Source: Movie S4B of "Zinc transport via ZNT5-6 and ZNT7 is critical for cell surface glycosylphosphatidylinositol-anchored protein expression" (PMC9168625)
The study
The authors disrupt genes for zinc transporters of the early secretory pathway in cultured human cells and in medaka fish (Oryzias latipes), and test what this does to proteins held on the cell surface by a GPI anchor, and to the fish.

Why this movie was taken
It is one of a set of touch tests on medaka of different genotypes, including wild type. This larva is Znt5-/-;Znt7+/- (both copies of Znt5 and one copy of Znt7 disrupted by CRISPR/Cas9). The companion movie, S4A, shows this genotype without the touch test. Here the larva is touched with a fine needle, the long pointed object entering from the lower right. Single panel, pale larva on a dark background; no fluorescent marker is described for this movie. Larvae in the matching figure are 7 to 8 days postfertilization; the age is not stated for the movie itself. Frame interval and scale are not given; many of the 293 frames are repeats (about 88 distinct).

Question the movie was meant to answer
What does a larva of this genotype do, if anything, when it is touched with a needle?

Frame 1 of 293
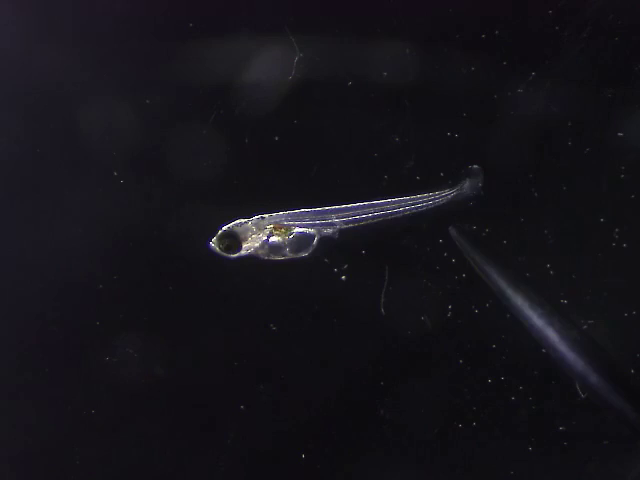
The system is a medaka larva's touch-escape circuit. In fish larvae generally, touch on the skin excites somatosensory neurons (trigeminal on the head, Rohon-Beard or dorsal root ganglion neurons on the trunk and tail). These drive hindbrain and spinal circuits, and motor neurons then release acetylcholine onto the axial muscle, bending the body and starting a swim within tens of milliseconds. ZNT5-6 and ZNT7 carry zinc into the early secretory pathway, where three GPI-anchor enzymes (PIG-N, PIG-O and PIG-G) probably need it [PMC11209640]. In zebrafish, a GPI-anchor synthesis mutant loses touch responses because its Rohon-Beard neurons lack surface sodium channels. The touch therefore asks whether one remaining Znt7 copy, without Znt5, leaves enough function for a sensorimotor response.

The larva is still untouched: the needle tip lies just ventral to the tail, with a gap between them. Its trunk is nearly straight, showing no escape bend, and only the tail end tilts dorsally. The eye is pigmented, the long trunk is formed, and rounded clear compartments, probably yolk with oil, fill the belly. The larva is seen in profile, whereas the wild-type larva in the companion movies shows its back to the camera, so this one is probably lying on its side, perhaps from poor postural control. One frame cannot separate quiet rest from paralysis.

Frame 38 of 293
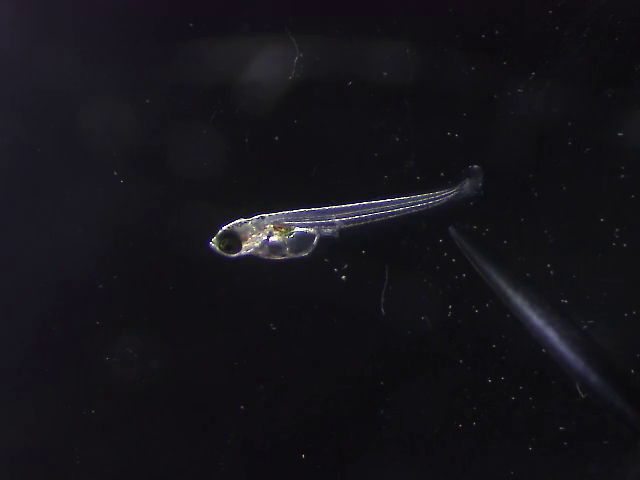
The larva stays motionless, with no sign that its motor circuit has fired: head, trunk and tail hold the same outline and position throughout, without a bend, tail flick or drift. The needle tip also keeps its gap from the ventral side of the tail, so the skin's touch neurons have probably had no direct contact to report, and this stillness is a pre-stimulus baseline rather than a failed response.

The heart, however, appears to be beating. A small pinkish patch just behind the gills, at the front of the yolk where the heart lies, changes shape repeatedly from image to image, on a cycle of roughly 13 frames, while the yolk beside it stays steady. The larva is therefore probably alive, and its stillness is a matter of nervous system or axial muscle rather than of death. Shifts in the bright tissue above the yolk are irregular and cannot be assigned to a movement.

The absence of spontaneous swimming fits either a resting larva or weak locomotor drive, and many of these frames are repeats, so the quiet period may be short. Whether this genotype can sense touch and contract its axial muscle remains untested.

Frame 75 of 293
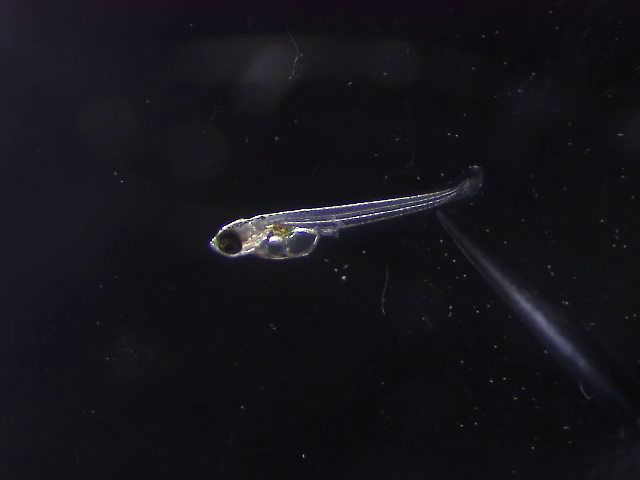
The larva's escape circuit is still silent as the stimulus closes in. The needle tip starts to advance partway through this interval and ends just short of the ventral edge of the tail muscle, while the trunk stays straight, the tail keeps its slight dorsal tilt, and the body neither bends nor moves away.

The visible gap is now so narrow that contact is uncertain. The median fin fold is thin and nearly transparent, and in zebrafish larvae it carries touch-neuron endings, so the tip may already be brushing it. No dent or displacement of the tail shows that force has reached the skin, so this is not yet a failed touch response.

The larva also gives no visible response to the approach itself. That is weak evidence of a deficit, because a slow needle coming from behind and below probably moves little water past the lateral line hair cells and gives the eye little warning.

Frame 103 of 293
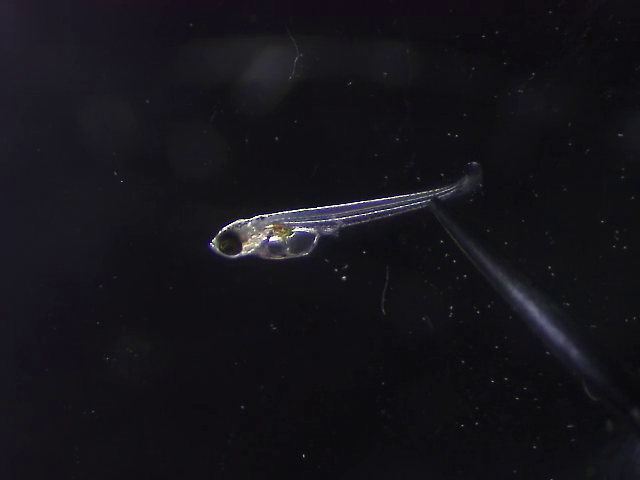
The larva's skin is now almost certainly being touched, and its escape circuit has produced no visible movement so far. The needle tip reaches the ventral edge of the tail midway through the interval and overlaps it while the body is still at rest. Only in the last image has the rear of the tail shifted dorsally, in the direction of the push, by about 1% of body length. The head tips very slightly the other way, so trunk and head turn together by somewhat under one degree. This is the passive turning of a body pushed at one end rather than a bend made by axial muscle.

In zebrafish larvae, tail touch usually triggers forward swimming within tens of milliseconds. Here several images pass between the first overlap and the first displacement without any bend, but the frame timing is unknown, and the tip may at first lie above or below the tail rather than press on it. A slow, gentle push may also excite touch neurons weakly. If stillness persists, the fault could lie in sensory firing, central relay, neuromuscular transmission or muscle, and this view cannot tell which.

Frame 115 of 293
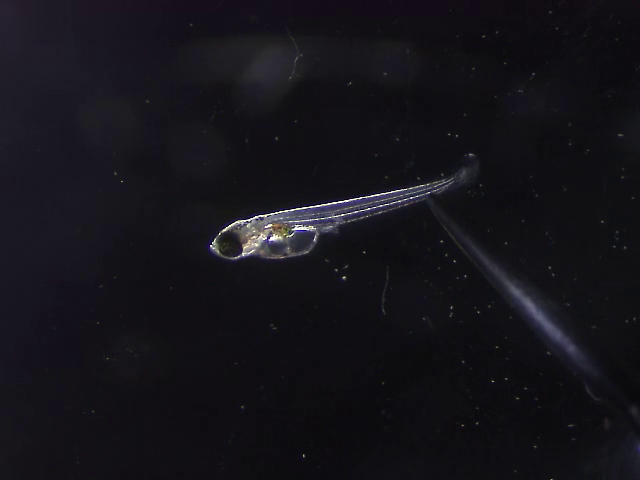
The larva's axial muscle still shows no sign of being driven, although the needle is now clearly pushing on the tail. As the tip advances a little further dorsally and toward the head, the rear trunk and tail rise with it, in small steps of no more than about 1% of body length per new image. The rear trunk has now risen by about 4% of body length in all. The head tips slightly ventrally at the same time, so the whole body turns by about three degrees around a point near the front of the yolk, and the trunk stays nearly straight. This is how a passive, fairly stiff rod behaves, with the notochord probably giving most of the stiffness. An escape would instead send a fast bend or undulation along the trunk and carry the larva off.

The visible displacement makes weak contact a less likely explanation for the silence: touch neurons in the skin should have been deformed. The larva lets itself be moved, neither pulling away nor flicking its tail. Slow loading could still excite touch neurons less than a sharp poke, so absent sensory firing, failed relay and inexcitable muscle all remain possible.

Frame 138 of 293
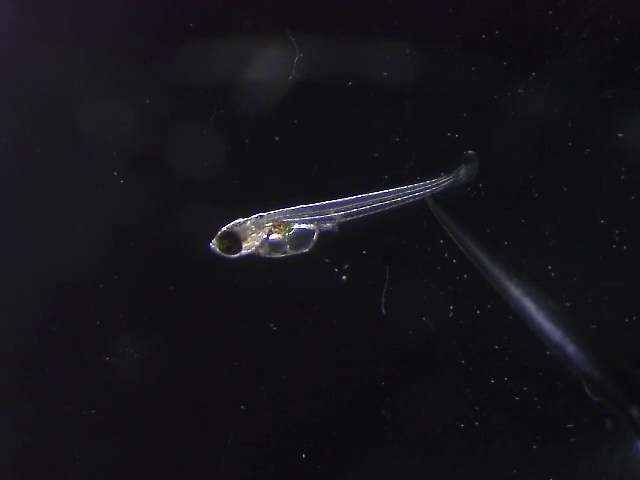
The larva stays passive under sustained contact: no axial muscle contraction is visible, and no escape bend, tail flick or forward swim follows the touch. The needle is now held almost still against the ventral edge of the tail, while the whole larva, head and yolk included, creeps dorsally by about 1% of body length and then comes to rest before the interval ends. The creep is slow and smooth, and the trunk keeps its gentle curve, so it is probably residual push, perhaps with a slight passive roll, rather than swimming. Debris next to the tail stays put, which argues against a broad water drift unless that debris lies on the dish floor.

The head had tipped ventrally during the push and now moves back dorsally, so the turning gives way to a small sideways shift of the whole body.

A late response becomes less likely, although the real elapsed time is unknown. A steady hold is also a poor stimulus for touch neurons that adapt quickly, so continued stillness here adds less evidence than the missing response at first contact. Whether the block is sensory, central or neuromuscular remains open; a sharper poke would test it better.

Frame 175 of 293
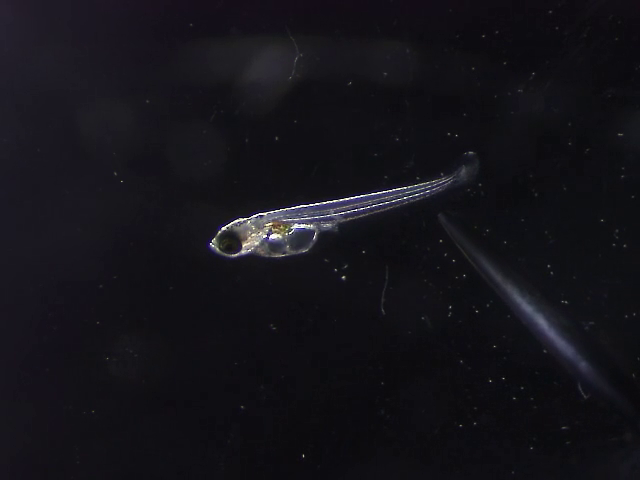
The larva's escape circuit stays silent as the touch ends. The needle backs away from the ventral edge of the tail in small steps and leaves a clear gap, while head, yolk and trunk hold their position, with no bend, flick or swim.

On release the tail eases back by less than a tenth of the distance it was pushed, so the push mainly moved the larva to a new resting place and flexed its axis only slightly against the notochord's stiffness. It also makes no righting or repositioning movement. The slow creep had already stopped before the needle left, so the release itself does not tell residual push from water drift.

Removing a load can itself excite rapidly adapting touch neurons, but so gradual a withdrawal is a weak test of that. One complete gentle touch has therefore passed without a visible motor response. The contact spanned about four cycles of the rhythmic heart signal; even for a heart beating four times a second that would be about one second, far longer than the tens of milliseconds a fish larva usually needs to escape. That is consistent with a touch-response deficit in this genotype, but does not place it in sensory neurons, central relay or muscle.

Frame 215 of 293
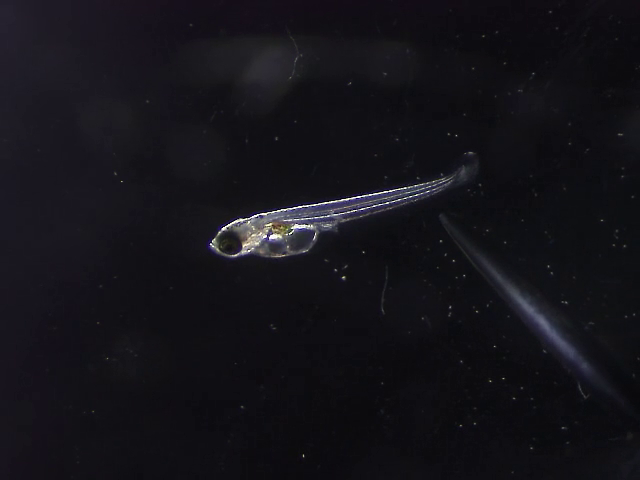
The larva makes no delayed response in the period after the first touch. Head, yolk, trunk and tail keep the same outline and position, with no late flick, swim or righting movement. The needle backs off slightly further, pauses, then begins to edge toward the tail again, leaving clear water between tip and skin throughout. The touch neurons are therefore getting no new direct contact, and this stillness is a rest between stimuli, not a second failed response.

The heart region behind the gills keeps its rhythm of roughly 13 frames per cycle while the trunk lies still. Cardiac muscle is thus still contracting, so the larva is alive and not every muscle is inexcitable; axial muscle, which needs motor neurons to drive it, is the part that stays silent.

A larva that had sensed the touch but been slow to act could have moved now, so the continued quiet modestly weakens a simple delay, though the elapsed time is unknown. Spontaneous swimming is absent too, so the silence need not be specific to touch: low locomotor drive, or a neuromuscular or skeletal muscle fault, would look the same as lost skin sensation. The renewed advance may lead to a second touch.

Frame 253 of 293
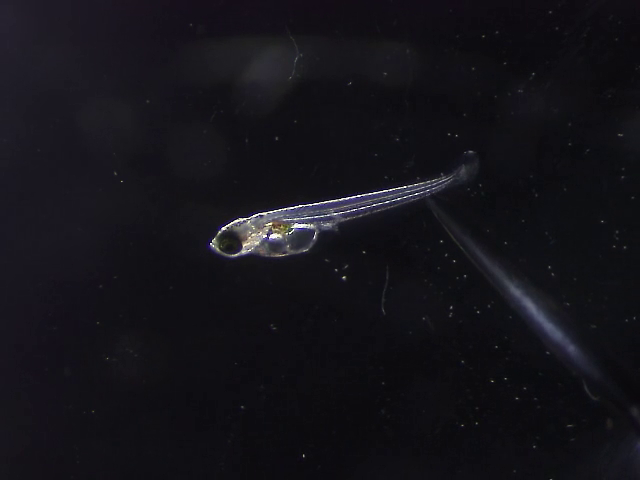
The larva's escape circuit again stays silent as a second touch begins. The needle advances in small steps, fastest early on and then slowing. Its tip closes the gap and meets the ventral edge of the rear trunk, a little ahead of the tail fin. The head and yolk hold still and the trunk keeps its outline. The tail end sits at most a trace further dorsally, which fits the first slight push on a passive body rather than axial muscle contraction.

The touch neurons there have probably only just been loaded, so this is not yet a second failed response. If the silence lasts, a one-off lapse becomes a less likely explanation for the first. Habituation is also a poor one, since in fish it weakens an existing response and none was seen here. The approach is again slow, so weak excitation of touch neurons remains possible alongside a central, neuromuscular or muscle fault.

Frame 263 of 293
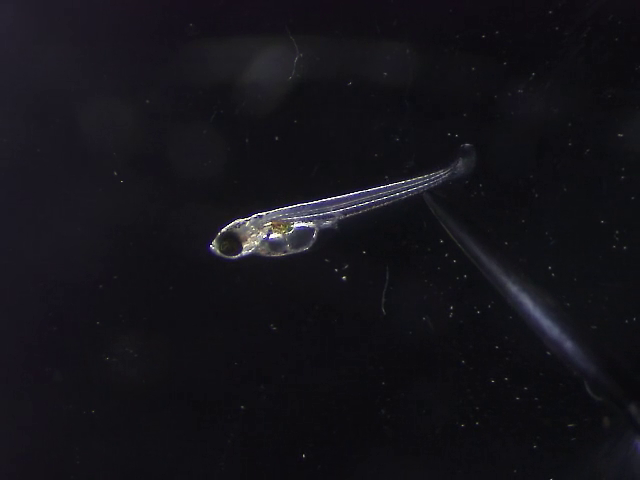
The larva yields passively to the second touch, with no visible escape response. As the needle edges dorsally and toward the head, the rear trunk and tail rise with it in small, gradual steps, by nearly 3% of body length. The snout tips slightly ventrally at the same time, so head and trunk turn together, by about two degrees, around a point near the front of the yolk. The larva is therefore again swinging as a nearly rigid rod, as in the first push, with little flexing along its length.

The direction of motion also argues against muscle. Fish myotomes bend the body mainly left and right, which in this profile view would carry the tail toward or away from the camera and foreshorten it. The tail instead moves dorsally, following the push, and the trunk keeps its apparent length.

The skin is now visibly loaded a second time, so a one-off lapse becomes a poorer explanation for the first silence. Both pushes were gradual, however, and weak sensory drive, failed relay and neuromuscular or skeletal muscle failure remain indistinguishable.

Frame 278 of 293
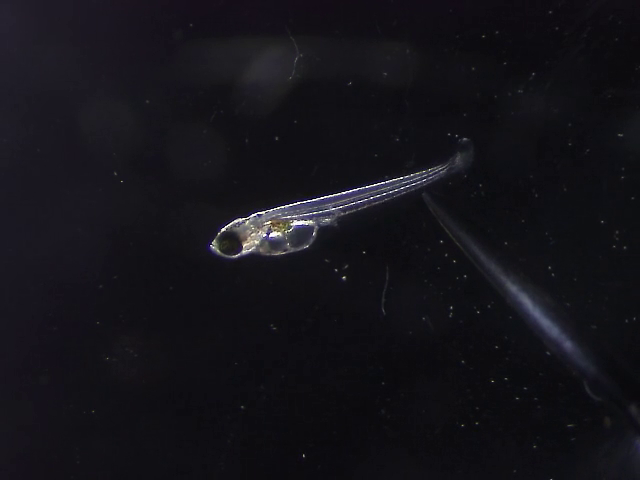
The larva's axial muscle remains undriven as the second touch eases from a push into a near-still hold. The rear trunk and tail rise a little further dorsally, most of it early and then slowing. The body turns about one degree more, and then the head and yolk begin to shift slightly dorsally as well. No fast bend, flick or swim appears.

By the end, a thin dark space separates the needle tip from the ventral edge of the trunk muscle. The larva is probably not pulling away, because the separation develops gradually and in the direction of the push. Residual motion of the body or surrounding water would explain it, as would continued light pressure through the nearly transparent fin fold. A very weak contraction cannot be fully excluded.

The repeat now resembles the first touch: passive turning, then slow creep of the whole body. Two similar silences make a consistent lack of response to gentle touch more likely than a one-off lapse, but still do not separate lost skin sensation from failed central relay, neuromuscular transmission or skeletal muscle.

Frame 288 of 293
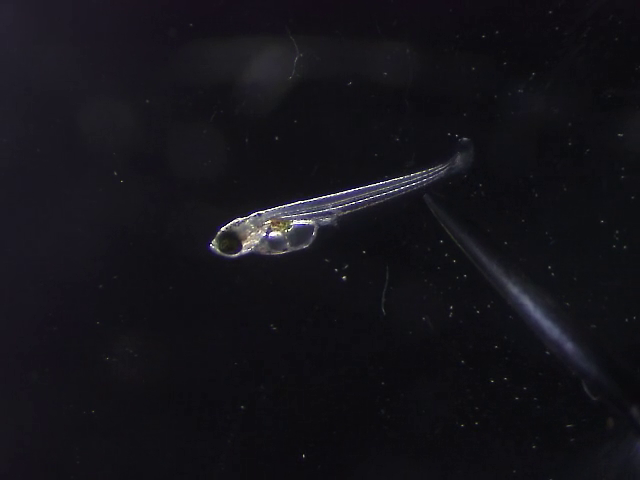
The larva stays motionless as the second touch ends, so its escape circuit has now given no visible response to either stimulus. The trunk and tail hold their position, and only a last trace of slow dorsal creep remains in the head and yolk. The needle barely moves, at most easing back a trace, and a thin dark space still separates it from the trunk muscle. The body neither springs back nor rights itself.

The larva is very probably alive: its trunk is clear and sharply outlined, whereas dead fish larvae usually turn opaque, and the heart region behind the gills has kept up a rhythm in the still periods before and between the touches.

For this individual, one Znt7 copy without Znt5 did not support a visible response to gentle touch. Wild-type larvae can answer such a touch: in the companion movie the wild type curls as the needle meets its tail and has left the field by the next new image. A Znt5+/-;Znt7-/- larva also escapes, so one Znt5 copy without Znt7 is enough where one Znt7 copy without Znt5 is not, as later summarised by the same group [PMC11209640]. Loss of GPI-anchored proteins needed for touch-neuron excitability is a plausible cause, but untested here, and a neuromuscular or skeletal muscle fault remains possible.

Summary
In fish larvae generally, skin touch neurons drive hindbrain and spinal circuits, and motor neurons then contract the axial muscle, producing a bend and swim within tens of milliseconds. ZNT5-6 and ZNT7 bring zinc into the secretory pathway, where three GPI-anchor enzymes probably need it [PMC11209640], so losing them could impair this circuit.

The larva was motionless before contact (frames 1 to 75), apart from a rhythmic change at the heart of about one cycle per 13 frames. The needle met the ventral edge of the tail at about frame 90. By frames 103 to 138 the body had turned passively by about three degrees around a point near the front of the yolk, tail dorsally and head slightly ventrally, and then crept dorsally, without a fast bend or flick. The larva stayed almost where it had been moved as the needle withdrew (frame 175) and made no delayed movement (frame 215), while its heart kept its rhythm. A second touch began by about frame 253, turned the body again by a similar angle by frame 278, and eased to a nearly still end by frame 288. The body motion followed the push or faded after it, so the larva behaved as a passive, nearly rigid rod. Real times are unknown because the frame interval is not given; the first contact spanned about four heart cycles.

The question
This larva showed no visible active response to two gentle touches of the tail and rear trunk; it was only pushed. For this individual the movie answers the question clearly, best seen at frames 103 to 138 and 253 to 278, with no delayed reaction at 175 to 215 or by 288. A very brief twitch between frames cannot be fully excluded.

The companion movies supply the comparison. The wild-type larva bends as the needle meets its tail and is gone by the next new image; the Znt5+/-;Znt7+/- and Znt5+/-;Znt7-/- larvae also escape, after roughly 15 frames of apparent contact, against about 50 frames of silent contact in the first touch here. One Znt5 copy without Znt7 therefore supports escape where one Znt7 copy without Znt5 does not, so the two transporters are not equivalent for this behaviour; the same contrast is stated in a later paper from the group [PMC11209640]. Each genotype is one touched larva here and touch strength was not controlled. The movies cannot show whether sensory neurons, central relay, neuromuscular transmission or muscle failed, or whether GPI-anchored proteins are responsible.

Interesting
The larva is alive but its axial muscle is silent. The rhythm is confined to the heart region in both still periods, so cardiac muscle still contracts while skeletal muscle is never seen to act, even between touches. The fault may therefore extend beyond touch sensation to locomotor drive or muscle. In humans, loss of ZNT5 can cause lethal cardiomyopathy [PMC8110774] and a ZNT5 variant severe hypotonia with preserved tendon reflexes [PMC11712426], so both heart and movement deserve testing. Confidence is high for the rhythm, moderate for the broader motor fault, because the recording is short. Electrical stimulation of muscle, optogenetic activation of motor neurons, touch-neuron recordings and high-speed heart imaging would separate these causes.

The larva lies in profile, as it does in the untouched companion movie, and makes no righting movement, while wild-type and Znt5+/-;Znt7-/- larvae show their backs. It is therefore probably lying on its side, from poor vestibular function, no swim bladder inflation, or paralysis. Side-lying alone does not prove paralysis: the Znt5+/-;Znt7+/- larva rests partly rolled and still escapes. Confidence is moderate. Otolith and swim bladder imaging and tilt-evoked eye movements would test this.

The trunk stays transparent and sharply outlined, and the belly keeps large clear compartments, probably yolk and oil. The axial tissue seems grossly preserved despite the immobility, while yolk use might be slow. Confidence is low without age-matched siblings in the same view. Muscle birefringence and yolk measurements in siblings would test muscle structure and yolk use.

